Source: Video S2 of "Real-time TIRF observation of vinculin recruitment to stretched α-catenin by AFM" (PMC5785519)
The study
The authors combine atomic force microscopy (AFM) with total internal reflection fluorescence (TIRF). Purified mouse α-catenin fragments fixed to a coverslip are pulled with an AFM tip while full-length mouse vinculin in solution is imaged. No cells are filmed.

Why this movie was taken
It is one of two example movies of the fluorescence signals recorded during AFM measurements. Green is vinculin labelled with Alexa Fluor 488 (10 nM), lit only within about 150 nm of the coverslip. In each measurement the tip approaches, waits in contact, moves up 40 nm, holds, then retracts fully (retraction at about 3.68 to 4.20 s in the paper's time course). Three panels side by side, probably three separate recordings; the panels are not labelled, and whether each pull caught α-catenin is not stated. Each panel appears to be the 15 × 15 pixel region around the tip position. Exposure 50 ms, about 14.76 frames/s; the printed clock runs from 0 to 5 s. No scale bar.

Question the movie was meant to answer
Does vinculin fluorescence near the tip change during the measurement, and if so, when, and how does its timing relate to the AFM steps?

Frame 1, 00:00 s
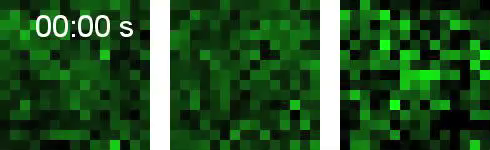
Α-Catenin is the force sensor of cell-cell junctions: in cells it links the cadherin-β-catenin complex to actin, and its middle (M) domain hides a vinculin-binding helix within a folded helical bundle. Other work shows that a few piconewtons of pull can open that bundle, so vinculin's head can bind and, in cells, its tail can add a further link to actin. Full-length vinculin also holds itself closed through head-tail contact, so whether it binds stretched α-catenin without other activators is a real question. Here the AFM tip stands in for actomyosin tension, and labelled vinculin should report an opened site by staying at the coverslip.

At time zero, before the 40 nm pull, most vinculin should be free. Molecules diffusing through the evanescent layer cross it in well under one exposure, giving only diffuse background. The left and middle panels fit this: their signal is dim and scattered, with no distinct central focus. The right panel has a small group of brighter pixels near its centre, perhaps vinculin already bound or stuck to the surface or tip. However, that panel is grainier throughout, perhaps from different contrast scaling, so one frame cannot separate retained molecules from noise. Persistence over the coming frames will be the test.

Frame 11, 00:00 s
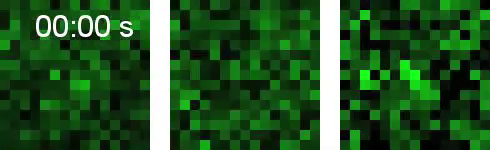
In the right-hand recording, something fluorescent stays at the tip position, probably before the pull. The central cluster recurs in the same place through the first 0.7 s, while isolated bright pixels around it come and go. Free vinculin should cross the evanescent layer in about a millisecond or less, so a signal lasting many 50 ms exposures implies retained molecules or a steady source such as light from the tip itself. Vinculin on unstretched α-catenin is possible but unlikely at 10 nM: in solution the closed M1-M3 fragment binds the vinculin D1 head domain only at about 10 µM (PMC8091058). Vinculin stuck to glass or tip, or α-catenin already open, are alternatives. Its brightness and outline vary without a trend, so this is not evidence of binding or release.

The left recording also holds a source at the tip position, much fainter and broader, which adds up over these exposures although each one shows it poorly. Only the middle recording is at plain background. Force-dependent recruitment would therefore have to appear as a sustained rise above a source already present in two of the three recordings.

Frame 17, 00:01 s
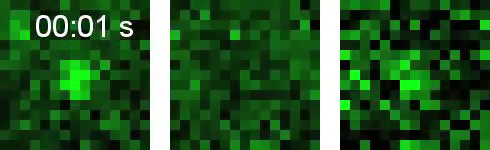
In the left-hand recording, the dim source at the tip position has become bright and stayed so. It flares for one exposure just before 1 s and falls back to its weak level, then about 70 ms later rises to roughly four times that level within a single exposure and holds there in the next. A sudden rise confined to a few pixels is what vinculin stopping at the surface would look like, since free molecules would only raise the diffuse background. The flare could be a brief visit that did not hold.

Vinculin binding to α-catenin is one reading. The arriving tip could produce the same rise by carrying adsorbed vinculin, or its own luminescence or scattered light, into the evanescent layer. The clock does not show when contact ends and the 40 nm pull begins, so the rise cannot yet be tied to force. Because a weaker source was there first, it may mark added molecules or brightening of what was already held, not necessarily a first arrival.

The right-hand signal still recurs, fluctuating without a trend, while the middle recording stays at background.

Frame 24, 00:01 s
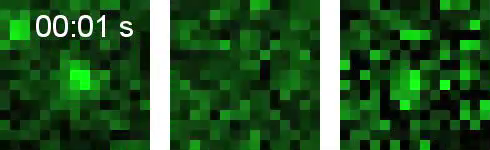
The left-hand source stays at the tip position throughout this roughly half-second interval, so whatever carries the dye is retained, not passing through. Its brightness and outline vary between exposures, and it looks somewhat smaller at the end, but that is within the flicker. There is no clear further step up, which would suggest another vinculin arriving, and no drop to background, which would mean release or bleaching.

The main change is away from the tip. Near the corner beside the clock, a weak patch in the same recording brightens at about 1.1 to 1.2 s, a fraction of a second after the tip source, and mostly stays bright. The general background does not rise with it, so stronger illumination is unlikely; chance timing, or a disturbance by the tip that lets dye settle at both places, remains possible. If it is labelled vinculin, it is being held where the tip is not pulling, perhaps on unstretched α-catenin or bare glass. Retention alone therefore does not show force-dependent binding; timing against the pull is what matters.

The right-hand central signal still recurs weakly, and the middle recording shows no sustained focus, so no retention is detectable there yet.

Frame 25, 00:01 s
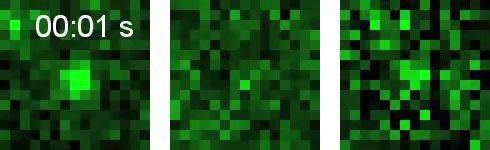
No binding or release is resolved in this interval. The source at the tip in the left-hand recording is still held at the surface. It is broad and bright again after looking smaller, which supports reading that shrinkage as photon flicker rather than vinculin leaving. The regained brightness alone does not show a second vinculin arriving. The off-tip signal beside the clock is smaller but still present, so dye also remains where the tip is not pulling.

In the middle recording one pixel near the tip brightens. A vinculin held through an exposure should spread its light over several neighbouring pixels, as the left-hand source does, so this is more likely noise or a very brief visit than binding. It would need to recur to count.

The right-hand central cluster persists with a changed outline but no clear step. Without the force trace, none of these signals can yet be assigned to stretched α-catenin.

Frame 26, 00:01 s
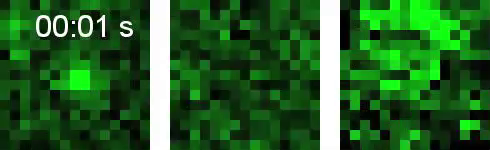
In the right-hand recording, a large amount of fluorescent material has probably entered or come close to the evanescent layer. The signal abruptly covers much of the half of the field above the tip position and reaches the panel edge, with a ragged arc running down toward the tip. One vinculin stopping on α-catenin should stay about as compact as the left-hand source, so this is not what a single binding event looks like. A drifting vinculin aggregate, blurred by motion or focus, is my best guess; light scattered by the moving tip or cantilever is another. If it is passing through, it should move or vanish within a few exposures. Until then, the weaker central source cannot be followed separately.

The left-hand recording keeps its source at the tip, more compact but still bright, so no release is evident; the off-tip signal is dimmer. In the middle recording the single bright pixel has not recurred, which supports noise or a brief visit rather than retained vinculin.

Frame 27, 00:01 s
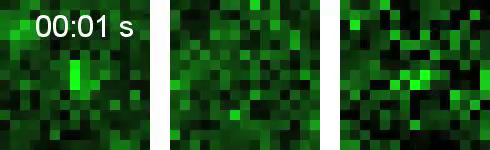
The large burst in the right-hand recording was a passing event, not vinculin being recruited. The extended signal above the tip is gone, and that area is back to scattered noise. Many independently bound molecules would be unlikely to release or bleach together this quickly, so whatever produced the light most likely moved through or out of the evanescent layer as a unit. A drifting vinculin aggregate still fits, as does brief scattering from the tip or cantilever; the disappearance does not separate them.

A few bright pixels remain at the tip position, much as before the burst. The weak central source therefore probably outlasted it, with no clear sign that extra vinculin was left behind.

In the left-hand recording, the source at the tip is still held but is thinner and about a quarter dimmer than its usual level, the lowest since it brightened. It remains well above its level before about 1 s, so most of the dye has not left. A brief dark spell of a dye, or movement in depth within the evanescent layer, would do this; one exposure cannot show partial release. In the middle recording, isolated bright pixels lie away from the tip, and no retained vinculin is detectable.

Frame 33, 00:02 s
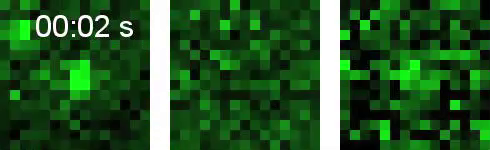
Whatever carries the dye at the tip in the left-hand recording remains held near the surface, now about a second after it appeared. The source returns from its thin outline to a compact, bright spot in every exposure, so the narrowing was flicker, not partial release. Bound vinculin would behave this way if it outlives many exposures without bleaching, but so would vinculin stuck to the tip, or light from the tip itself. Full retraction should help: tip-borne signal should fade as the tip leaves the evanescent layer, whereas vinculin on surface-anchored α-catenin or glass could remain.

The off-tip signal beside the clock has become brighter again after its dim spell. Dye held there probably fluctuates in emission or is exchanged, so its earlier dimming was not lasting loss.

In the right-hand recording, the weak central cluster breaks up in some exposures and re-forms in others, which shows no clear binding step. The middle recording still shows no retained vinculin.

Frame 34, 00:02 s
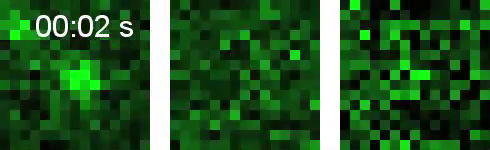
No binding or release of vinculin is resolved here. The left-hand source is still held at the tip position and is now somewhat broader, filling a compact patch a few pixels wide. That is the spread expected of a retained point source, and the widening is within its earlier flicker, so it does not show a second vinculin arriving. The off-tip signal beside the clock also persists, so dye is still held where the tip is not pulling.

In the right-hand recording, the central cluster has broken into a few separate bright pixels and is dimmer than in the previous exposure. Summed over the tip position it is still above the grain, and over the last half second it averages to a compact spot in the same place, so this is flicker in a weak but steady source and not release.

The middle recording has one bright pixel away from the tip and no sustained focus, so no vinculin is detectably retained at its tip.

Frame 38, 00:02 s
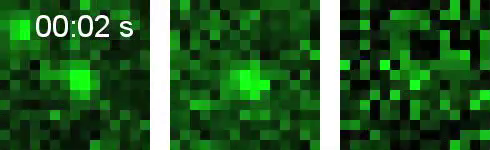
A fluorescent source has now appeared at the tip in the middle recording, where nothing had been retained before. A weak central glow precedes a compact bright spot that is still present and slightly broader one exposure later. Vinculin stopping at the surface partway through an exposure could give this faint-then-bright rise, but so could a tip bringing adsorbed dye or its own light into the evanescent layer. A few exposures are too few to call it stable binding.

From frame count, the onset is at about 2.4 s, against about 1 s in the left-hand recording. If both pulls follow the paper's time course, both signals begin before full retraction, but at different stages. Chance binding would vary like this, though at 10 nM a single site would typically wait longer than seconds.

The left-hand source and its off-tip neighbour remain held. The right-hand cluster re-forms and weakens again, so its earlier break-up was not release.

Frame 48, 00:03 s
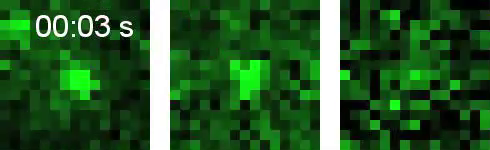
The fluorescent source at the tip in the middle recording is now clearly retained, which the first few exposures could not show. It stays at the tip position for over half a second, dimming and spreading partway through, then returns to a compact bright spot. It never clearly falls to background, so one molecule held there with fluctuating emission, or moving slightly in depth within the evanescent layer, explains this more simply than vinculin leaving and another replacing it at 10 nM. Vinculin on α-catenin, vinculin stuck to glass or tip, and light from the tip itself all remain possible.

The left-hand source and its off-tip neighbour are still held, with no step up or down. In the right-hand recording, the central cluster regathers, then fades to one modest pixel on a speckled background; release cannot be told from its usual flicker.

If these recordings follow the paper's timing, full retraction has not yet begun, so tip-borne and surface-held dye cannot yet be separated.

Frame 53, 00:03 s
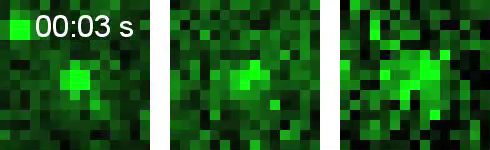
In the right-hand recording, fluorescent material is building up around the tip position. Its weak central cluster is barely above background at first, then brightens and widens over the last three exposures, about 0.2 s, into a patch several pixels across. One vinculin stopping on α-catenin should give a compact spot like the other two recordings, usually within one or two exposures. A broad, growing patch suggests several labelled molecules, a drifting aggregate or light from the tip. Unlike the earlier burst, this one is centred on the tip, so recruitment cannot be dismissed, but it must persist to count.

By frame count the rise runs from about 3.4 to 3.5 s. If this recording follows the paper's timing, that is late in the hold at 40 nm, just before full retraction.

The left-hand and middle sources remain held at their tips through their usual flicker, as does the off-tip signal beside the clock, so none of them shows release.

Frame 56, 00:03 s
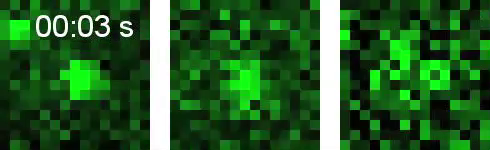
In the right-hand recording, the material that gathered around the tip is spreading or moving, not leaving. The patch breaks into separate pieces without a common centre, and its core fades, but the total light around the tip stays about three times its usual level in every exposure. A run of noise would not hold that level. A drifting or loosening vinculin aggregate, or several molecules not yet held at one place, fits better; one vinculin bound to one α-catenin does not.

The left-hand and middle sources are still held at their tips. The middle one looks elongated and the left-hand one is bright, both within their flicker. Dye also remains at the off-tip site beside the clock.

By frame count this interval runs from about 3.6 to 3.8 s, across the nominal start of full retraction. In the companion movie of the same experiment, the tip signals of all three recordings fall away together at about 3.7 s, within one to three exposures and with steady background, as expected if dye leaves with the tip. If the present recordings share that timing, the survival of the left-hand and middle sources already favours dye held at the glass over dye or light on the tip.

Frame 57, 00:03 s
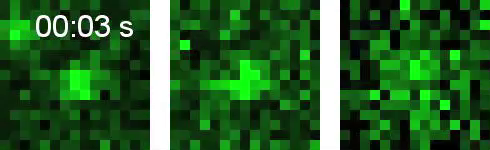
The left-hand and middle sources still mark dye held at their tip positions just after full retraction should have begun. The left-hand source is narrower and dimmer than an exposure ago, but that exposure was unusually bright and it is now at its ordinary level, so this is not tip-borne dye leaving. The off-tip signal beside the clock is also near its average. The middle source has regained a bright, compact core, so its earlier elongation was not the start of release.

In the companion movie, tip signals are almost entirely gone by this time. If the timing is shared, these two sources are better explained by vinculin at the surface, on α-catenin or glass, than by dye carried up on the tip.

In the right-hand recording, the separate bright pixels merge into a broad haze with a small brighter core. The total light near the tip is still well above that of the earlier weak cluster, so the extra material is still there, spread out and not stopped at one site.

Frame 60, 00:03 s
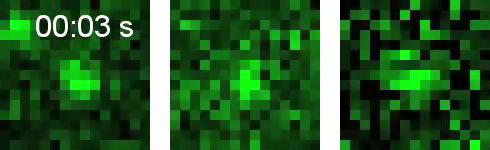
In the right-hand recording, the diffuse material around the tip has mostly gone and a compact source remains. The haze halves within one exposure, at about 3.9 s by frame count, leaving a spot at the tip position that dims once and then, at about 4.0 s, returns well above its weak earlier level. Material leaving while one site stays lit fits an aggregate that drifts off or breaks up and leaves some dye behind. It also fits the moving tip having spread or shadowed the light of a source already held there. A single bright exposure does not yet show lasting binding.

Dye at the left-hand and middle tip positions shows no loss, and neither does the off-tip signal, although full retraction should be well under way. In the companion movie, tip signals have vanished by now, so tip-borne dye should be gone here too if the timing is shared. The lack of any step down also means that the tip itself adds little detectable light in these two recordings. Vinculin held on α-catenin or on glass is left as the main explanation.

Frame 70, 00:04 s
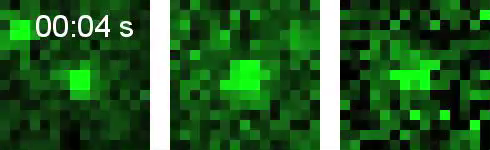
In the right-hand recording, the source at the tip position is now clearly brighter than before and stays so. It is compact and at full height by about 4.1 s by frame count, and it stands well above the grainy background until about 4.7 s, though less compact at the end. It lies at the same place as the weak source present since the start.

If the paper's timing applies, the tip is still retracting when this level is reached, so the pull itself is over. New vinculin may have stopped on recently stretched α-catenin, which could still be open briefly. Vinculin could also have landed on glass, been left behind by the tip or by the material that gathered there, or already been there and brightened once the tip no longer disturbed its light. The shared position suits the last readings but does not exclude the first.

The left-hand and middle sources persist too; the middle one dims briefly, then recovers. Surviving nominal retraction makes tip-borne dye unlikely and surface-held vinculin more likely, but the off-tip neighbour also persists, so this does not prove force-dependent binding.

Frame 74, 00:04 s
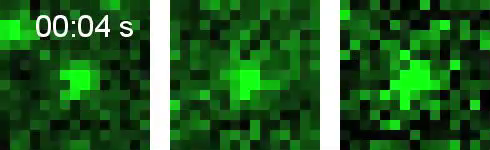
Dye is still held at the tip position in all three recordings at about 4.7 to 5.0 s by frame count, after full retraction should have ended if the paper's timing applies. In the right-hand recording, the source regathers into a compact bright spot, dims a little, then broadens. Its earlier loss of compactness was therefore flicker, and its rise near 4.0 s now looks like sustained retention. The display is saturated at its core, so the broadening does not show a second vinculin arriving.

The left-hand and middle sources also persist. With the tip probably beyond the evanescent layer, vinculin held at the surface now explains all three better than dye or light on the tip. Vinculin on an α-catenin that stayed open or was stabilised by binding would do this, but so would vinculin stuck to glass, and the off-tip neighbour persists too. The rises differ widely (about 1, 2.4 and 4.0 s), so no single AFM step clearly triggers retention, and force dependence would need force traces and no-pull controls.

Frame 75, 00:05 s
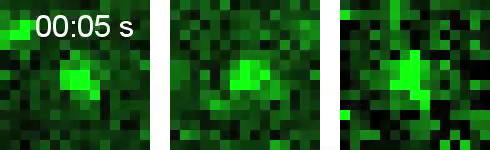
No release is visible at the tip position in any recording about 0.8 s after nominal full retraction. The right-hand source has become narrower with a short tail, while the left-hand and middle ones have changed outline only slightly. These shifts are within their earlier flicker, so they show neither stretching of α-catenin nor vinculin leaving. The off-tip signal beside the clock also remains, somewhat weaker.

With no ending seen, the retention times so far are only minimum values: about 4 s on the left, 2.6 s in the middle and 1 s on the right, counted from each rise to full brightness; weaker sources were already present on the left and right. Vinculin bound to an opened α-catenin could probably stay this long. Its head domain binds α-catenin freed of autoinhibition at about 30 nM (PMC8091058), and binding mechanically reinforces the activated M domain (PMC4843013), which should hinder refolding once force is gone. Vinculin stuck to glass would look the same, so persistence shows retention, not what holds it.

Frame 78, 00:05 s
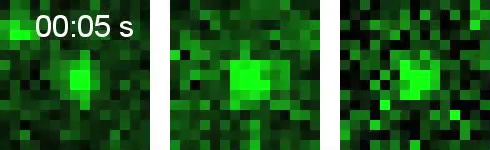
No vinculin is seen to leave the tip position in any recording by the last exposure, about 5.2 s. The minimum retention times since each rise become roughly 4.2, 2.9 and 1.2 s for left, middle and right.

The left-hand source and its off-tip neighbour dim in the same exposure and recover in the next. That suggests a small shared change in illumination or focus, or coincident photon noise, more than vinculin unbinding at two separate sites. The right-hand source loses its tail and becomes compact again, so the tail was flicker. The middle source ends broader, but its saturated core means this cannot count as a second vinculin arriving.

A lasting single-step drop would show a dye bleaching or a molecule leaving. Such drops can be seen with this method: in the companion movie all three tip signals fall to background at about 3.7 s, when retraction should begin. None occurs here, so the dye probably stayed on the glass side instead of leaving with the tip. With labelling per vinculin unknown, the number of vinculins held at each site stays open, as does whether stretched α-catenin holds them.

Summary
Α-Catenin acts as a force sensor: in other work, about 5 pN disrupts the interaction that keeps its middle domain closed (PMC4843013), exposing a vinculin-binding helix. Vinculin is itself autoinhibited by head-tail contact. Here the AFM tip replaces actomyosin pull, and labelled vinculin should show as a lasting spot only when held near the coverslip.

At 0 s the middle recording shows only diffuse signal, while weak sources already sit at the tip position on the right and, much fainter, on the left. The left one rises about fourfold at about 1 s and stays. At about 1.7 s a large, one-exposure burst crosses the right field, probably a passing aggregate or scattered light. The middle source appears at about 2.4 s and stays. On the right, a broad patch gathers at about 3.4 s, stays spread around the tip until about 3.8 s, then gives way to a compact source that is lastingly brighter from about 4.0 s. All three persist, flickering, to the end (about 5.2 s), beyond nominal full retraction. No release is resolved.

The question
Partly. Fluorescence near the tip does rise: on the left from a faint glow to a compact bright focus (about 1 s), in the middle from none to a focus (2.4 s), and on the right from a weak source to a broad patch (3.4 s) and then a bright spot (4.0 s). None falls at retraction. In the companion movie, spots that appear at about 1.8 to 2.4 s vanish together at about 3.7 s in all three recordings, matching the 3.68 s start of retraction. If timing is shared, dye left with the tip there and stayed on the glass here, so tip-borne dye is a poor explanation for the present spots.

The link to force is not answered. The left and middle onsets precede retraction, and the right begins just before it and settles during it, so they share no single AFM step. Without force traces or no-pull controls, vinculin on stretched α-catenin cannot be separated from nonspecific adsorption.

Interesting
1. Dye is also retained away from the left tip, beside the clock; it brightens at about 1.1 to 1.2 s, just after the tip source. Unpulled α-catenin should hold little vinculin at 10 nM, since the closed fragment binds the head domain only at about 10 µM (PMC8091058), so glass or already opened α-catenin is likelier. I am confident of the signal, not its cause. Compare surfaces without α-catenin, and a vinculin mutant that cannot bind it.

2. The two movies may show the two ends of one tether: when the pull breaks, vinculin leaves with the tip if α-catenin detaches from the glass, and stays if it detaches from the tip. Staying bound could keep α-catenin from refolding, a short molecular memory of force. Adsorption to tip or glass would look the same. I am sure of the contrast, unsure of the mechanism. Match each recording to its force curve and find which end ruptured.

3. Onsets within seconds are fast for one site at 10 nM: an assumed association rate of about 10⁶ per molar per second predicts a wait near 100 s. Several sites, locally concentrated vinculin, delivery by the tip, or selection of example recordings could explain this. Speculative. Vary vinculin concentration, use a bare tip, and count bleaching steps on unsaturated data.

